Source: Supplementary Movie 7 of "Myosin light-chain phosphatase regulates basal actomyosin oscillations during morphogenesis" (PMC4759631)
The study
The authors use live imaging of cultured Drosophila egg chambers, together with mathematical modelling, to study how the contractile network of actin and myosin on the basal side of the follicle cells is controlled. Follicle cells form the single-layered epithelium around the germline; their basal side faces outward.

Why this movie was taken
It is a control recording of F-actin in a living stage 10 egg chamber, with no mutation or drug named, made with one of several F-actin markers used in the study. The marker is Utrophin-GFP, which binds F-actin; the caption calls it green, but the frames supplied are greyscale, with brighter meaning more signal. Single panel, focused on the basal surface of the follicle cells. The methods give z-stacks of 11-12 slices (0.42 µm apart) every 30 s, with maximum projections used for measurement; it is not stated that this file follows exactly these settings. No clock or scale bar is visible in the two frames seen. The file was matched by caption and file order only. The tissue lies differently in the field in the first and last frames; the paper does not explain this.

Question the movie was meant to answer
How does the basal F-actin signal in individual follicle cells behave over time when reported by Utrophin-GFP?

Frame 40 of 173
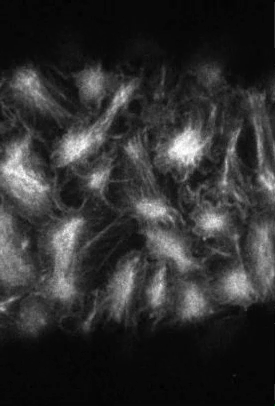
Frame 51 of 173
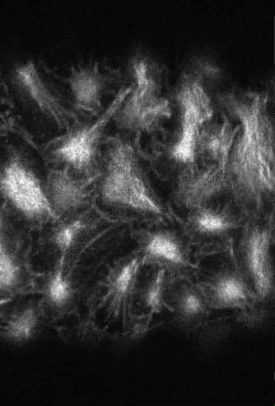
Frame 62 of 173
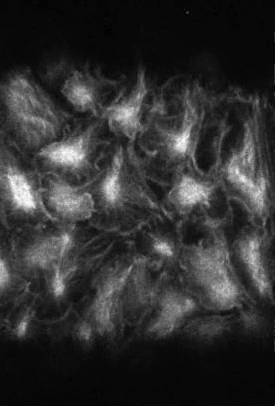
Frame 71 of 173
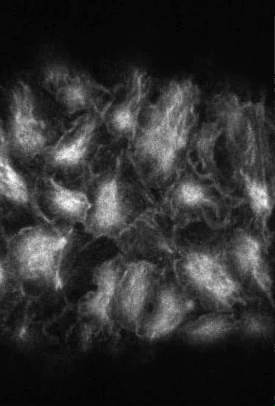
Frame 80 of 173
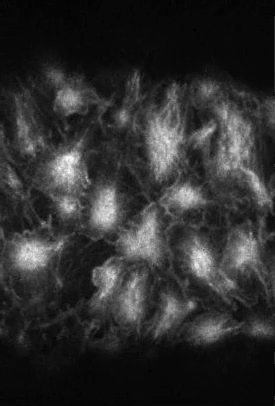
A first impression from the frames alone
One central site reloads four times at almost equal intervals in an otherwise irregular tissue. Frames show new mats here beginning near 32, 71, 108 and 148, so the intervals are about 39, 37 and 40 frames. The notes doubted that this was one cell. By eye, the site's shift between the first three loadings roughly matches that of the neighbouring upper-middle cell, which supports one moving cell; the match is poorer from the third to the fourth. Inference: some cells may keep a fairly accurate clock while others skip or merge rounds, so the broad spread of periods could mix regular and irregular oscillators.

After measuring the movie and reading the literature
One site reloads evenly; a clock is unproven
A patch of actin in the middle of the egg-chamber wall formed four times at nearly equal spacing, probably in one cell, but too few cells could be followed to say that this cell keeps better time than chance or its neighbours.

Two things needed for the claim are missing. A membrane marker would be needed to prove one cell, and enough cells followed for many rounds would be needed to prove unusual regularity. Neither can be had from this file, and one test came out against the claim: an ROI carried only by measured tissue flow does not recover all four loadings.

Follicle cells repeatedly build and lose a mat of actin on their outer face. The first reader thought one central site rebuilt its mat four times at nearly equal intervals in an otherwise irregular tissue.

The four loadings are there. A detector run over the whole tissue has rises at frames 37, 73, 109 and 150. A moving ROI gives intervals of 36, 36 and 41 frames (CV 7.7%). A straight path not fitted to the middle two events gives 37, 35 and 41, while peak-to-peak spread is about 12%. The one image shift falls at frames 83-88, away from the onsets.

One cell is likely (about 0.7). At two of three handovers the shrunken mat lies at the corner of the outline that the new mat fills; near frame 107 this is unclear. The mats also moved 58 px left, against 20-34 px for the tissue.

Is it unusually regular? The site is the only 1 of 5 followed cells with three even intervals on two different paths. B, with the clearest outline, gave about 19-24, 36-38 and 36-41. A looks even on a path fitted to its events but not on a straight one (67, 34). E gave 57; C gave 50-54 and 42-46. So the tissue is mixed, as the reader said. But three intervals this even arise in 18% of draws from these four neighbours' nine intervals, and the site was picked because it looked even. Automatic linking gave a rough 12-23% for at least one such chain and itself found none. Regularity beyond chance is not shown.

Of three other movies, only Movie 5 had steady measuring spots, 2 of 9 usable ROIs; Movie 2 had 0 of 4 and Movie 8 had 0 of 1. These were not outlined cells.

The source paper reports a preferred period in control cells and plots single cells with repeated peaks. Its supplementary text holds only the model; Supplementary Fig. 2, on the other markers, was not available.

My reading is an ordinary oscillating cell with an even run. Seen: four loadings at one site. Inferred: one cell. Untested: any clock, or any class of accurate cells.

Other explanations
1. Two or more cells loading in turn. For: flow-path failure, 58 px against 20-34 px, ambiguous f104-112. Against: outlines at f63-74 and f139-153. About 0.3.
2. An unusually accurate cell beside irregular or slower ones. For: the site is the only 1 of 5 steady on two paths; B, E, C and (on a straight path) A are less even or slower. Against: three intervals, post-hoc choice, chance 0.12-0.23 and 0.18. About 0.1.
3. Focus, stage or brightness artefact. Against: neighbours change at other frames (B 41, 64, 101-102, 138); the only shift is at f83-88. Under 0.03.
Chance selection is part of the best explanation, not excluded by any test here.

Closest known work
PMC4759631 (source, passages opened) is nearest: same tissue, same oscillation, single control cells with repeated peaks. Left as new: only that a Utrophin-GFP site shows three near-equal intervals; the paper pools intervals across cells. PMC5865161 (passages opened): basal myosin as a ROCK/phosphatase oscillator; its methods say autocorrelation averages out irregularities; no cell-by-cell regularity in the passages read. PMC5399299 (passages opened): adhesion controls basal myosin oscillation and period; irregular signals named for some genotypes. PMC11001887 (passages opened): later stages; cycle time of each cell by autocorrelation over 25-30 min. He et al. 2010 (Nat Cell Biol) was not found in the search and not read.

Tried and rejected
First registration diverged through a sign error; replaced by one that passed a known-shift test. Strip edges move about 85 px down while the pattern moves about 20 px, so edges were not used. Automatic linking missed the site's own chain and joined different cells; none of its 3-interval runs had CV <=7.7% (0 of 8, 10 and 15), so it neither supports nor refutes the site and its null is only rough. ROI autocorrelation gave no clear tissue period (mean negative from lag 16; first peak median 46 in 517 of 806). An earlier version of this report said neighbours were equally steady; the independent-path check withdrew that for A.

